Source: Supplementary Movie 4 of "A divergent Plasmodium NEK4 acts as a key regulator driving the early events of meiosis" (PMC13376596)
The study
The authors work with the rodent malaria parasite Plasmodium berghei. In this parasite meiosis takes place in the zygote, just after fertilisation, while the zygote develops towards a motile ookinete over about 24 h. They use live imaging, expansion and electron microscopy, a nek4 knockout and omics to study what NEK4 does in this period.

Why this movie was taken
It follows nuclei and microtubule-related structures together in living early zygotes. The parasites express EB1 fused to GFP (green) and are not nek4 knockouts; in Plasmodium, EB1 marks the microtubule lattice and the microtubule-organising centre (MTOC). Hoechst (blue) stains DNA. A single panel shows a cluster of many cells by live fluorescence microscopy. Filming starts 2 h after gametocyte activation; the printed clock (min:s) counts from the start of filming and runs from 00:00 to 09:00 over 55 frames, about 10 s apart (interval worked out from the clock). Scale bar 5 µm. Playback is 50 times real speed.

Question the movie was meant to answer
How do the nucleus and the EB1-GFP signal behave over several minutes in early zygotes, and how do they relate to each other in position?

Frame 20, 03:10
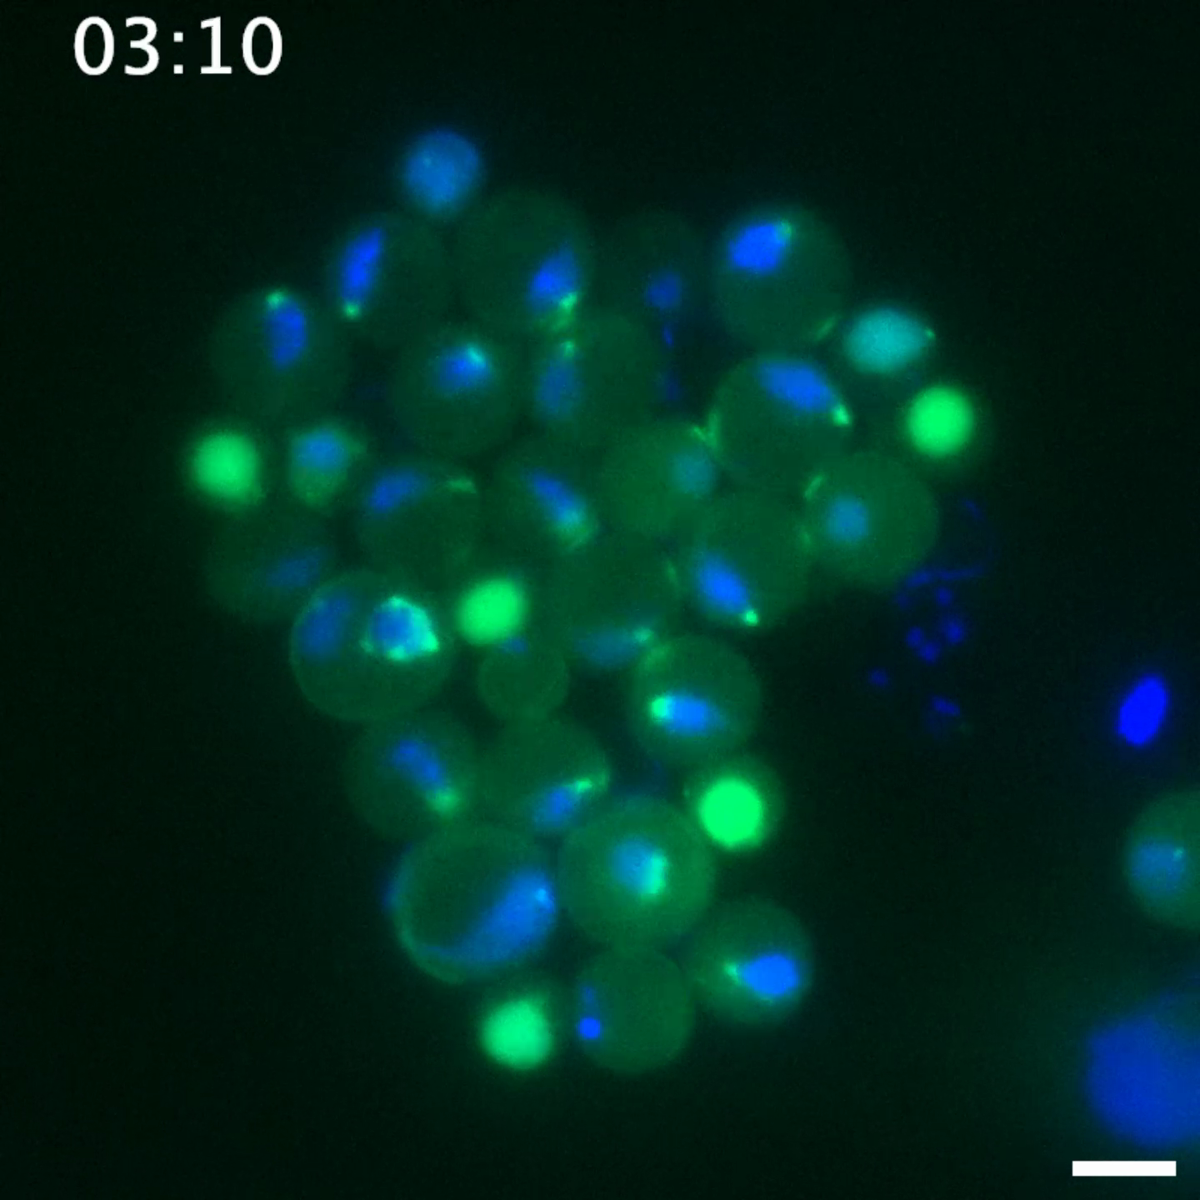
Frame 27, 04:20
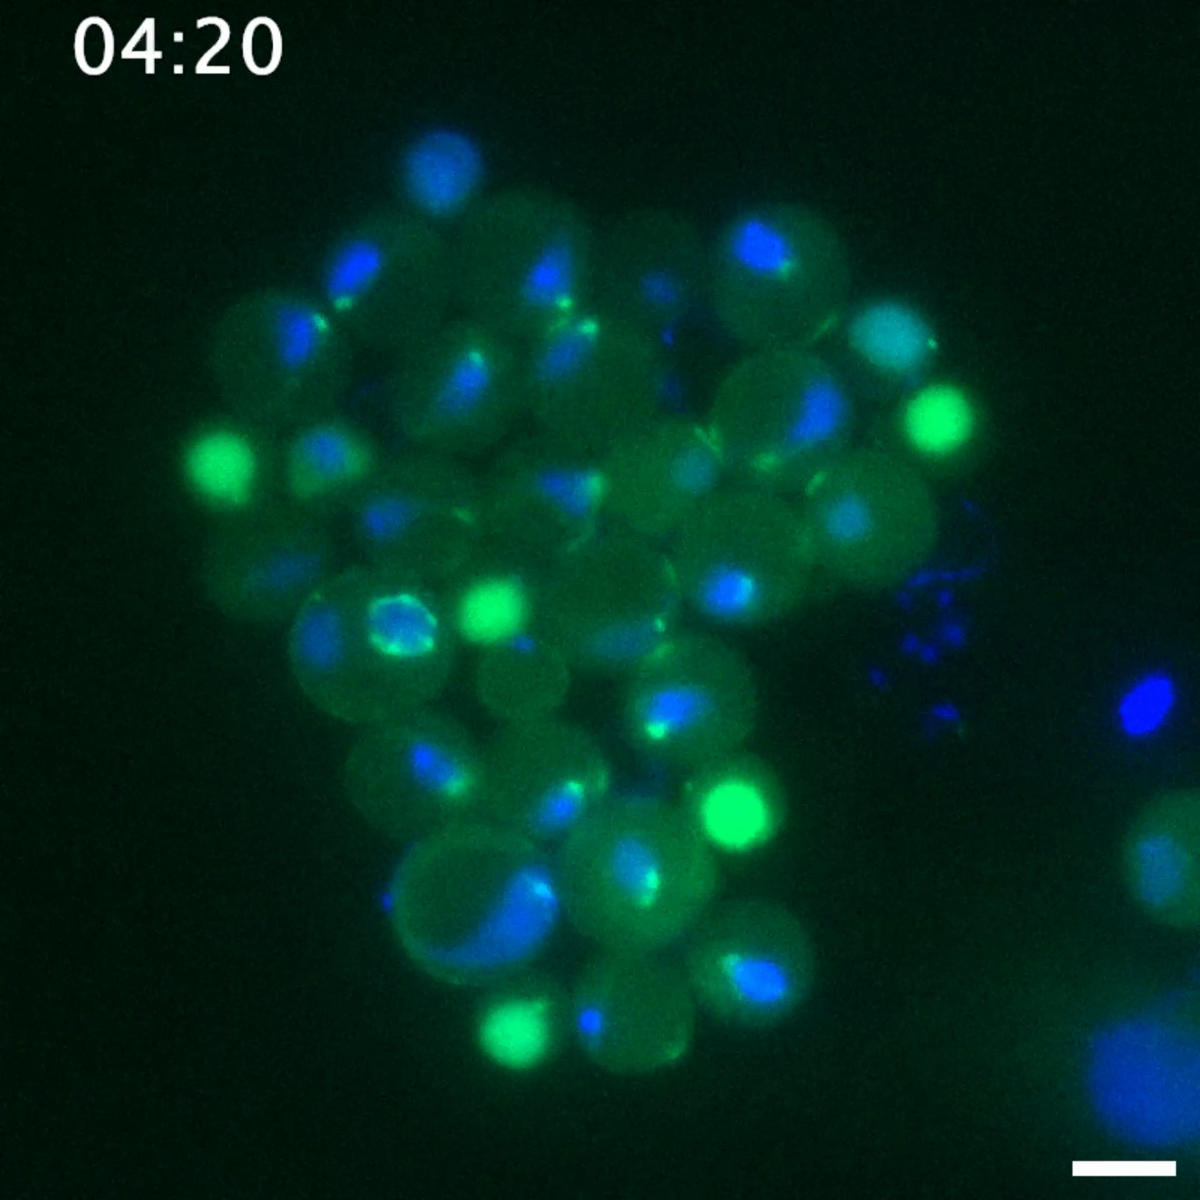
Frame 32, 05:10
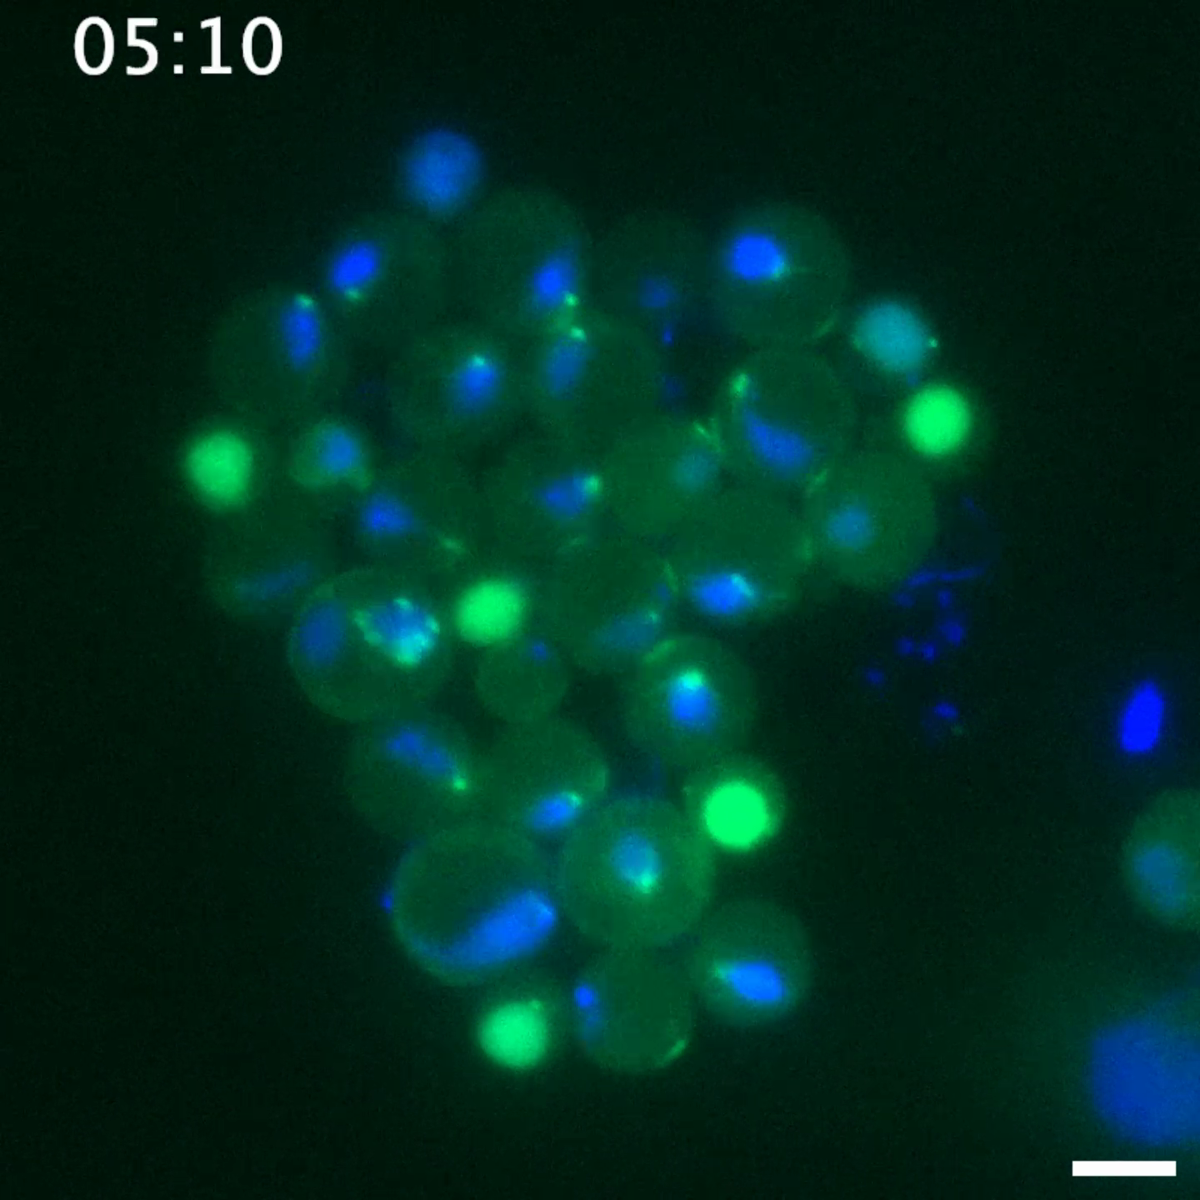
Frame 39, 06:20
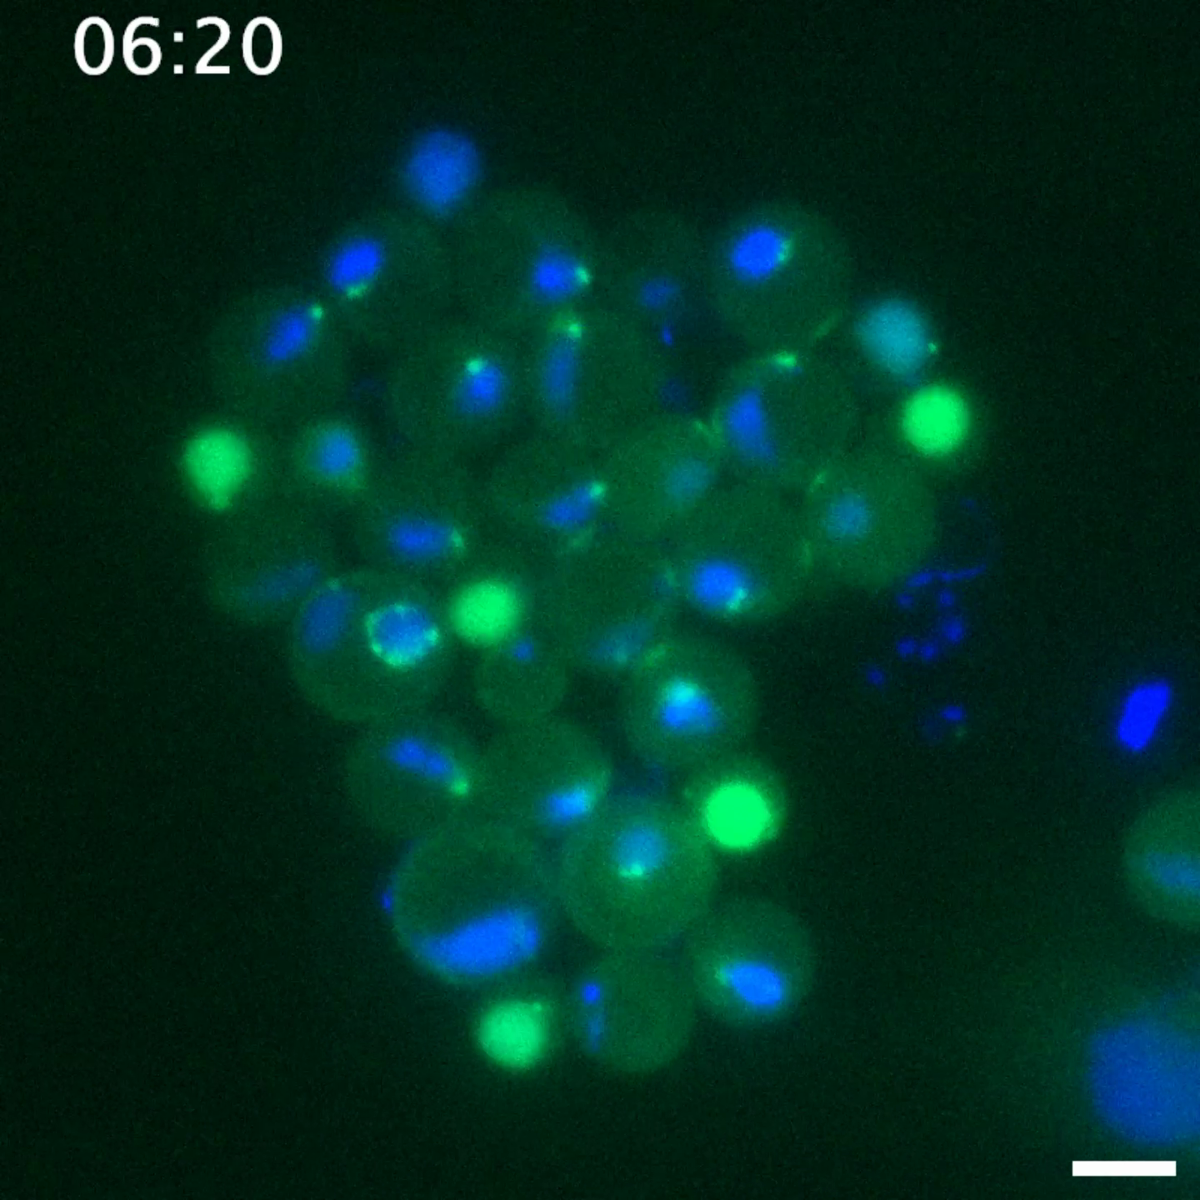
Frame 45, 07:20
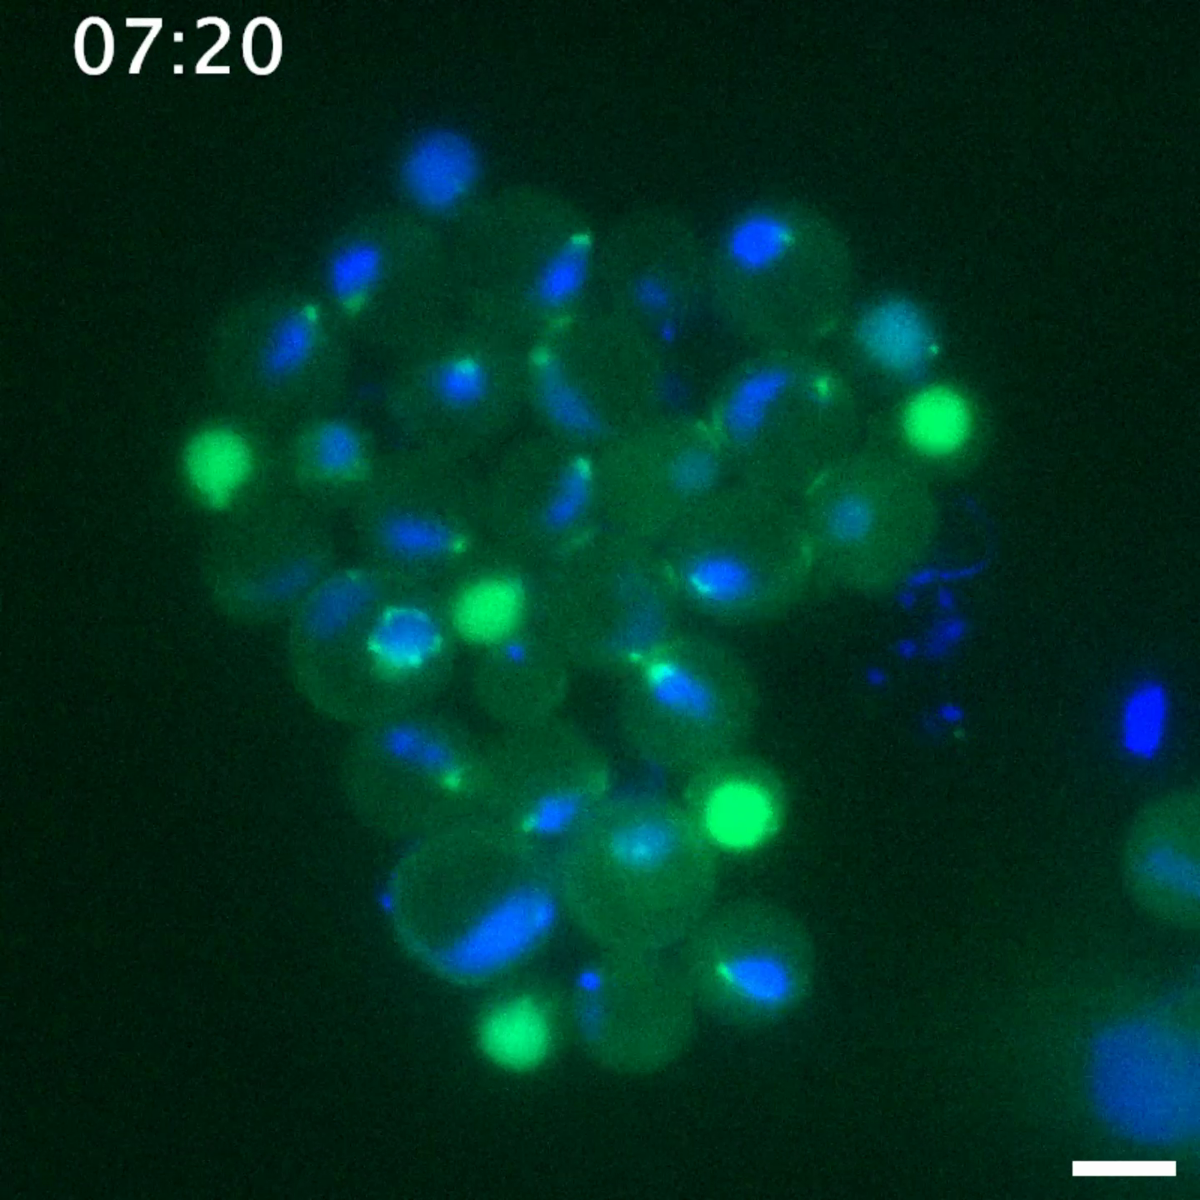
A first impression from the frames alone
MTOC runs almost a full circuit along the cell edge in one direction, nucleus trailing, then reverses. Frames show: the EB1 focus sits at the right edge, then travels right-bottom-left-top to the upper right between about 03:10 and 07:20, with runs and pauses. The nucleus tapers toward it and follows. After about 07:50 the focus turns back. Knowledge: the best-known meiotic nuclear movement (fission yeast horsetail) is a back-and-forth oscillation in an elongated cell. Inference: in a round zygote a cortically pulled MTOC may circle instead, so cell shape would convert oscillation into rotation.

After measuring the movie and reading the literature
Malaria zygote's MTOC nearly circles one cell
In 1 of 17 tracked round malaria zygotes the microtubule centre ran about nine tenths of the way round the cell in one direction with a stretched nucleus following, then turned back; the other 16 made no comparable edge circuit.

First, what is missing: no 3D track, drug, or usable knockout track was available, so no cause is tested; and the test of 'round shape makes rotation' that could be run came out against it, at 1 of 17 cells.

After fertilisation the malaria zygote is round and begins meiosis. Its microtubule-organising centre (MTOC), marked by EB1-GFP, sits on the nucleus; another EB1 patch marks the future apical end (APC). In one zygote the reader saw the MTOC run almost round the cell, tow the nucleus, and turn back.

The observation holds. From 03:10 to 07:50 the focus turns 325 degrees clockwise in 25 of 28 steps, over about 16 um. The tapered nucleus turns 273 degrees, reaching the same angles 30-110 s later, although their step-by-step speeds correlate best at zero lag. The APC streak stays within about 8 degrees (sd), so the cell is not spinning. The path is not always at the edge (radius down to 1.8 of 3.4 um). On the return the focus closes on the nucleus (3.65 to 1.44 um), which lies ahead of it, so this is not towing in the other direction.

The interpretation is only partly supported. The neighbours are round too, yet 12 of the other 16 foci cover 180 degrees or less, and the four above pass near the cell centre, where angle means little. In the NEK4-GFP movie 22 of 23 nuclei sweep 142 degrees or less; the exception's APC mark also moved. Steps in this cell are persistent (0 of 20,000 shuffles match, though mixing rest and run helps), but only 4 of 9 cells tested show this, and a range this large has a probability near 0.085 as the best of 17 random-sign walkers. The best reading is a long run of the known movement. That shape permits it, or dynein pulls it, is inference.

This is the paper's own example: Movie 5 and Fig. 2b, traced at one-minute steps. The authors state that the MTOC leads, the nucleus looks pulled, and the periphery is stationary. I did not find the near-circuit, lag or return stated, and their scheme draws a two-headed arc; Figs. 3 and 6 and the supplementary figure pages were not viewed. One-way nuclear rotation is known in mouse meiosis with a stable MTOC, and pole-led towing in fission yeast, back and forth. What is left is a single measured near-circuit. Tracking many zygotes in 3D would show whether orbiting is a real mode.

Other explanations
1) Whole-cell rotation, about 0.03. Against: streak sd 8 deg against a 325 deg sweep; the paper argues the same. Caveat: the streak touches a neighbour's and is overlapped by the focus near frames 27-32.
2) Chance extreme of wandering. Random signs on this cell's own steps give its range with P = 0.005; best of 17 gives 0.085, so the range alone does not exclude chance. Autocorrelation is significant in G, H, K and A (P < 0.03) but not in B, C, F, I or N, that is 4 of 9 cells tested. Memoryless motion about 0.07; a chance long run of persistent motion is part of the best explanation.
3) Tracking swap, about 0.02. Against: one focus seen in all frames shown, and the nucleus turns 273 deg by separate tracking. Weakest link: the 1.8 um step at frames 26-27.
4) Projection of a path on a sphere, likely for part of the inward excursions (frames 24-28, 50-55). It would not remove the turn in 2D, but whether the return crosses the cell or passes above or below cannot be told.
5) Light or dye stress causing the late reversal, about 0.1; no control tests it.
6) Pull toward the APC by linking microtubules. A fast run does head to the APC side (frames 26-30), but the focus goes on more than 100 deg past it, so this alone fails.

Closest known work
Nearest: PMC13376596 (source, opened): same cell, MTOC leading, stationary APC, horsetail analogy. Left as new: the measured near-circuit, positional lag and return, in one cell.
PMC4831013 (opened, passages): S. pombe horsetail; the pole drags the nucleus, and the nucleus is extended at the cell tip and compact on return. Differs: back-and-forth.
PMC4263375 (opened, passages): mouse spermatocytes; nocodazole-sensitive unidirectional nuclear rotation. Differs: the MTOC stays fairly stable and the nucleus spins in place.
PMC9140367 (opened, passages; review): nuclei rotate, oscillate or translocate in meiosis, with Drosophila nuclear rotations cited. The Drosophila paper itself was not opened.
PMC12776498 (preprint of the source) and PMC10499817 (Plasmodium EB1/ARK2): search abstracts only.

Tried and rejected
Cell rotation. Drift. Tracking error. Rotation as a general behaviour: 1 of 17. Repeat in Movie 2: the first pass used misplaced circles and gave false 4 um jumps; redone; the one large sweep was set aside because its APC mark moved. Large nuclear angles in cells A, E, L and P in a check come from nuclei near the cell centre (median r/R 0.10-0.25). Knockout against control: net 0.31 um (8 nuclei, Movie 10) against 0.34 um (19 nuclei, Movie 8) in 90 s, path 1.25 against 1.31 um; this did not reproduce the paper's difference, but linking and drift removal were crude, so it is not evidence either way.

